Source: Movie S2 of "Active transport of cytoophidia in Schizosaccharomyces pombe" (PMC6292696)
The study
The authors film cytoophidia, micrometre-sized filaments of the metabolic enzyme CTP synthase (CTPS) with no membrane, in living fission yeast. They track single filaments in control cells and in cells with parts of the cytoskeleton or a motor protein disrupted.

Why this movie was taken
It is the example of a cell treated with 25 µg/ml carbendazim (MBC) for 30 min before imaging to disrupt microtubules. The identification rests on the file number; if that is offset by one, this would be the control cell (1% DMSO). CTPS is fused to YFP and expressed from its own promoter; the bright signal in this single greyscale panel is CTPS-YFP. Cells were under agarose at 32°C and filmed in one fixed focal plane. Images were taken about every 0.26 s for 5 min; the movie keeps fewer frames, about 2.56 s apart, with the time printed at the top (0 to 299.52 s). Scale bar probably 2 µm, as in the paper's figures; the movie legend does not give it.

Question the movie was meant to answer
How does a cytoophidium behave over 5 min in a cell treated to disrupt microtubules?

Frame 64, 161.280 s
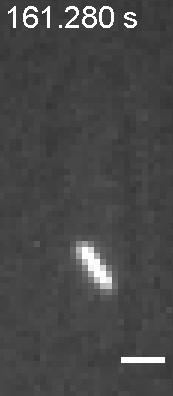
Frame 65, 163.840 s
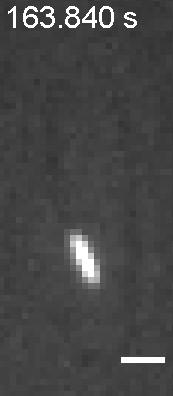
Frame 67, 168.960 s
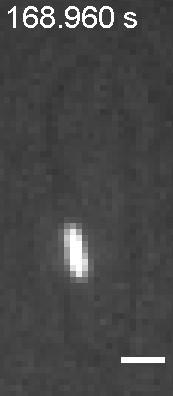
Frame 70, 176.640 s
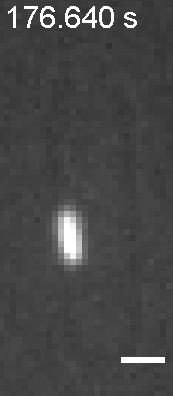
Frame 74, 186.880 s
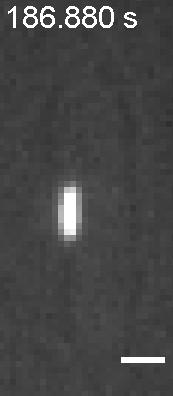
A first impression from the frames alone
The long slide runs toward mid-cell, the wrong way for simple Myo52 carriage on cables from the nearer tip. Frames: the slide takes the rod away from the nearer cell end toward the faint mid-cell patch, and the motion then reverses repeatedly near that level. Established knowledge: interphase actin cables grow from formins at the cell tips, myosin V walks toward the barbed end, so toward the tip, and cables themselves flow inward. Inference: inward cable flow with the rod clinging to a cable, or a cable reaching across from the far tip, explains this direction better than Myo52 walking to the nearer tip. Reversals near the middle would fit overlap of cables from both tips. The notes discuss speed but not cable polarity.

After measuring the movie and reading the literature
Enzyme filament slides past the cell's middle
In one drug-treated fission yeast cell an enzyme filament slid about 3.6 µm from one half of the cell to the middle and then edged past it; the direction is real, but there was too little room for so long a slide toward the nearer end, and with no actin filmed the direction alone does not show what moved it.

What moved the rod cannot be tested here: no actin, For3 or Myo52 is imaged, and the movies hold only four qualifying runs in two cells. What follows about mechanism is inference.

What is seen is clear. The cytoophidium wanders for two and a half minutes in the lower half of a 14 µm cell. Between 153.6 and 192 s it slides 3.6 µm upward at 0.09 µm/s and stops at mid-cell beside the nucleus. The outline and nuclear patch, recovered with the rod masked out, stay still and match the outline in Fig. 2A. No shuffle of the rod's own steps reproduces the slide.

One part needs correcting. Swings of 0.40-0.74 µm follow the slide, but swings before it are the same size, 0.33-0.79 µm, so reversals are not a feature of the middle. A second run then goes on in the same direction, and the rod ends 1.3 µm past mid-cell. Both runs in this cell head toward the upper tip.

Does the direction speak against Myo52 carriage? For this one slide it excludes walking to the nearer tip, if cables there are uniformly oriented. It does not choose between a cable from the far tip and inward cable flow. The rod had only about 2 µm of room below it, so a slide this long could go only up.

The counts point both ways. Two of four runs start off-centre and both go inward; in the control one there was room to go outward, which leans weakly toward flow. The other two start at the middle and go outward, including a 3.9 µm control run to near a tip, which flow from that tip would oppose. The single LatA and myo52Δ movies have no runs.

Cable flow is reported from about 0.1 µm/s and the cytoophidium mean is 0.15 µm/s, so speed does not decide. Loss of runs in myo52Δ and with a myosin V inhibitor weighs against simple flow, although another paper describes myo52Δ cables as curled. I put a far-tip path at about 50%, flow at 25%, cable sliding or mixed cables at 15%.

The source paper plots both runs in Fig. 2B-D as directed phases. It does not sort runs by direction or discuss cable polarity; supplementary images could not be displayed. The movement is the published example. What is left is a question for the authors' 283 directed phases: toward which tip does each run go, relative to the room available?

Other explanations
(a) Passive carriage on inward cable flow from the lower tip, about 25%. For: For3 dots passively follow cable flow to the cell centre, reported from 0.1 µm/s up, close to 0.09; both off-centre runs go inward (2 of 2). Against: directed phases vanish in myo52Δ and, per the paper, with a myosin V inhibitor that leaves actin filaments in place; 2 of 4 runs go outward from mid-cell, against flow from the tip they approach. Loophole: another paper describes myo52Δ cables as curled and bundled, while the source treats them as near wild type.
(b) Sliding or bending of a cable to which the rod is tied, or cables of mixed polarity, about 15%. For: Myo51 can move filaments relative to each other in vitro; the rod shifts sideways during the slide. Against: nothing direct; no cable is seen.
(c) Movement with the nucleus or bulk cytoplasm, about 5%. Against: the nuclear patch stays near y≈195 while the rod moves 75 px; microtubule-independent nuclear movement is about 12 nm/min.
(d) Chance diffusion, drift or tracking error, about 5%. Against: shuffle tests and a fixed outline.
(e) Myo52 walking to the nearer tip is excluded by direction for this one slide, if cables from that tip are uniformly barbed-end out (established knowledge, not tested here).

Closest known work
Nearest: PMC6292696 (source, opened): same cell, same two runs, actin- and Myo52-dependent; left over is only the direction question, unanalysed there.
PMC4232767 (opened at passages): cytoplasmic cytoophidia in S. pombe filmed every 5 s; movement called constrained, cytoskeletal basis left open.
PMC2605553 (opened at passages): For3 dots passively follow retrograde cable flow to the centre; the flow rival's mechanism, but no large cargo. One estimate assumes cables from the two tips do not overlap at the centre, which would not help my far-tip reading.
PMC3386988 (opened at passages): exocyst dots go toward tips at about 1.2 µm/s, needing Myo52.
PMC8015250 (opened at passages): in MBC the nucleus moves toward the growing tip, needing actin cables but not myosin V; far slower, and tip-directed. Reports curled myo52Δ cables.
PMC4833314 (opened at passages): myosin-V vesicles move to the division site, in cytokinesis only.
PMC3510019 (Lo Presti 2012) and PMC4230589 are not in the open collection, so cable polarity and overlap could not be checked there.

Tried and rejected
Stage drift or misread outline: rejected. Chance: rejected by two shuffles in the main movie (0 of 5000 each); S1 0 of 5000 and p = 0.0024; nothing in S3 or S4. Geometry as the explanation of every inward run: came out against it in 1 of 2 off-centre runs. A centre-directed rule: not supported, 2 of 4 runs go outward from the middle. Reversals at the centre as a sign of cable overlap: not supported, swings before and after are the same size; my first figure of 0.6 µm at most was too low and is corrected. Fast 20-s windows: main 12 inward, 3 crossing, 0 outward; S1 6 inward, 8 outward, overlapping windows, so not independent counts. Direction from Fig. 4A: not possible without time coding. Ten literature searches found no direction census. The first script failed on bar position.

